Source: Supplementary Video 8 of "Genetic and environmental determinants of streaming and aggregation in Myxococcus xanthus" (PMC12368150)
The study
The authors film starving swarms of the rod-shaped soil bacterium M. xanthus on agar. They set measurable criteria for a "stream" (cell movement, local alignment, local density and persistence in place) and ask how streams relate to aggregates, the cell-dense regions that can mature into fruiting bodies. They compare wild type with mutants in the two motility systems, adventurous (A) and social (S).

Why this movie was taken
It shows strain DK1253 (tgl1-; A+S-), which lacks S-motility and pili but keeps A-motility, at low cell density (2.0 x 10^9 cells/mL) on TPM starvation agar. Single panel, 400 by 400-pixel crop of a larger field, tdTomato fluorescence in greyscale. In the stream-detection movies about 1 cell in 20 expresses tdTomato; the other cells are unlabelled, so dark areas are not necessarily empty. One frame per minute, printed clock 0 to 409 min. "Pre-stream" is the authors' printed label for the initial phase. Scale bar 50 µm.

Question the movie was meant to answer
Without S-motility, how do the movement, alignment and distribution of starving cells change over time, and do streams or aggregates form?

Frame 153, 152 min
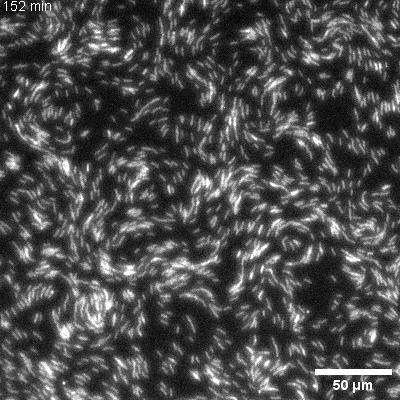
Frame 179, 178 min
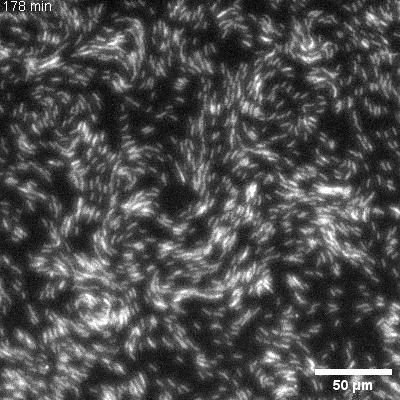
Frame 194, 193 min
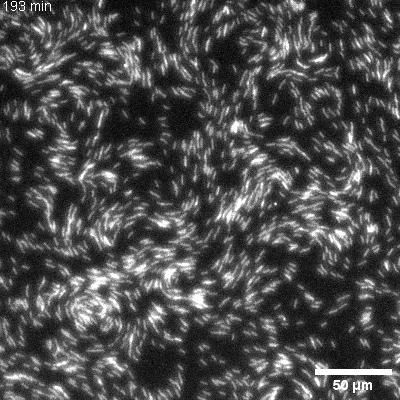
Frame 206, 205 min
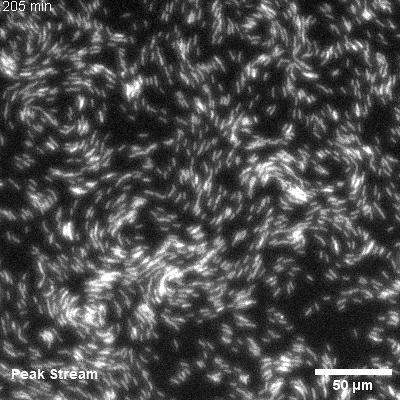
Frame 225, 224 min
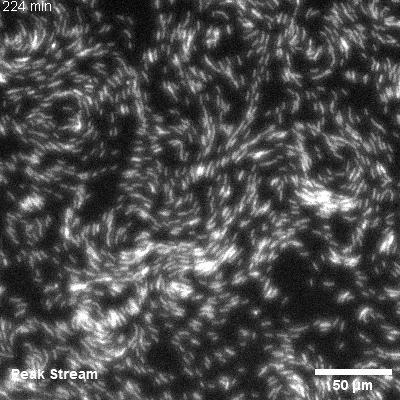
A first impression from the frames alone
Pili-less lanes keep one direction for more than four hours, far longer than any visible group of cells in them. Seen: the column flows toward the bowl from about 2 h to 409 min without turning back, at roughly 0.8-1.7 µm/min in the earlier measurements, while files, rafts and hooks pass through and are replaced. Established: M. xanthus cells normally reverse every several minutes under Frz control, which would abolish net one-way flow unless reversals are rare, asymmetric or synchronised. Inference: A-motile cells in the lane either suppress reversals or are re-sorted by polarity, and something outlasting each cell (slime tracks or neighbour flow) stores the direction. The background offers no explanation for this persistence.

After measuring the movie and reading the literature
One lane of pili-less bacteria flows one way
In one movie of a starving Myxococcus strain without working pili, cells that first moved equally both ways became a lane whose net flow kept one direction for nearly five hours, longer than any single cell could be followed in it.

What cannot be tested comes first: only one A+S- movie exists here, so replication in the strain is open, and the cause (reversal suppression, contact, slime, terraces) needs strains and imaging that the movie lacks.

Myxococcus xanthus cells normally switch front and back every few minutes, so a stream usually carries traffic both ways. The claim was that a lane in this pili-less strain keeps one direction for over four hours.

As net flow, it does. In the column, 1230 of 1535 five-minute steps go toward the bowl and 136 go back; 28 of 28 ten-minute bins from frame 124 to 409 keep the sign, at 0.8-1.3 µm/min. Kymographs agree. Transport is about 290 µm, roughly 2.7 lane lengths, while the longest clean runs tracked there are about 115 min. Individual cells are less strict: 63 of 163 tracks show at least one marked turn, some of them tracking swaps. Drift is excluded by antiparallel neighbours, a near-static dot and zero global shift.

The lane was not one-way from the start: frames 68-104 have 30% down and 29% up. Nor does it pour straight into the rising limb; most flow turns left, loops and returns along the bowl.

Persistent direction covers part of the field: 46 of 342 tiles, against 1 in wild type at the same density and 0 in four other movies. Elsewhere vortices drift, and 26% of tiles end up opposed. Aligned neighbours agree in direction 72-78% of the time after frame 124, against 52-57% in wild type and A-S+.

The likeliest reading is that long-running cells sort by direction and incoming cells preserve the lane's sign. Marked turns are rarer than in wild type and paths straighter. Column runs are no longer than the field-wide with-flow value, so no special lane memory is required. Against this, turning does not become rarer as order appears, and low-flow areas turn about twice as often, so neighbour effects remain possible. Slime or terraces (seen in Fig. S5C) could guide the axis but would not alone give a sign.

The source paper shows long-lived winding A+S- streams and, in Fig. S7, what looks like this same fast lane, but its measures carry no direction; Fig. S11 suggests that streams vary between replicates. One-way circulation with suppressed reversals is known in engineered A+S- cells. This is a long-lived new case of a known kind, from a single field.

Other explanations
1. Neighbour contact suppresses reversals in lanes. For: with-flow 60-68 min against 31 min in low-flow areas; known for TraAB-overexpressing A+S- cells. Against: the column is no better than the field-wide with-flow value. The apparent quick turning of against-flow cells (8 against 60 min, H6) is expected for any steady 90:10 split and from tracker swaps. About 20%; may combine with the best explanation.
2. A physical channel: tier edges or a local hollow guide the lane. For: Fig. S5C phase contrast of another A+S- field shows terraces with long-lasting outlines. Against: gives an axis, not a sign. Phase contrast is not available for this movie, so untested. As sole cause about 8%.
3. Slime tracks store the direction. For: models need slime following for circulating groups. Against: a track gives an axis, not by itself a sign (inference). Untested. As sole cause about 5%.
4. Normal frequent reversals with a small bias. For: 63 of 163 column tracks have a marked turn. Against: 136 of 1535 steps go up. About 5%.
5. Film or stage drift. Against: antiparallel lanes, near-static dot, no global shift. Under 2%.
6. Synchronised reversals. Against: 28 of 28 bins keep direction. Under 1%.

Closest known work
Nearest opened: PMC8651087 (passages). In a pili-less (ΔpilA) A+S- background, TraAB overexpression gives circular aggregates turning one way, 12 reversals in 443 cells over 60 min; the model needs long reversal periods (about 70 min) and slime following. Same: A+S-, one-way circulation, rare reversals. Different: engineered adhesion, rich medium, spinning discs.
PMC11754464 (passages): local polar order tuned by reversal frequency; correlation time 0.8 min, or 3.7 min in frzE. Different statistic and minutes-long.
PMC4550276 (passages): simulations, and a summary of earlier experiments: non-reversing A+S-Frz- cells form moving clusters, while reversing WT cells move inside stationary streams. Those experimental papers were not found in the search and not read.
Left as new: an open, roughly stationary lane with one-way net flow for about 285 min in a starving tgl strain without engineered adhesion or a frz mutation, arising from balanced two-way motion. One field only.

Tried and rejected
- Drift as the source of flow: rejected.
- Onset at frame 108: not supported; no net flow in frames 68-104, then blur.
- First reversal counter (85-100 min): awkward hysteresis code, replaced.
- An exact reversal interval: not obtained; 26-106 min in the main movie depending on search radius and threshold. Some marked turns look like swaps.
- Flow-dependent reversal from the with/against asymmetry: rejected as proof.
- "Lane feeds the rising limb directly": corrected to a left turn and loop.
- Longest tracks by duration at y about 383 are scale-bar detections; ignored.
- WT comparison is limited: WT moves fast, its tracks break more often, and 1-min frames miss quick turns. At a looser tile threshold (0.15 px/min) WT low density has 11 of 342 persistent tiles against 86 of 342, so it is much lower but not zero.

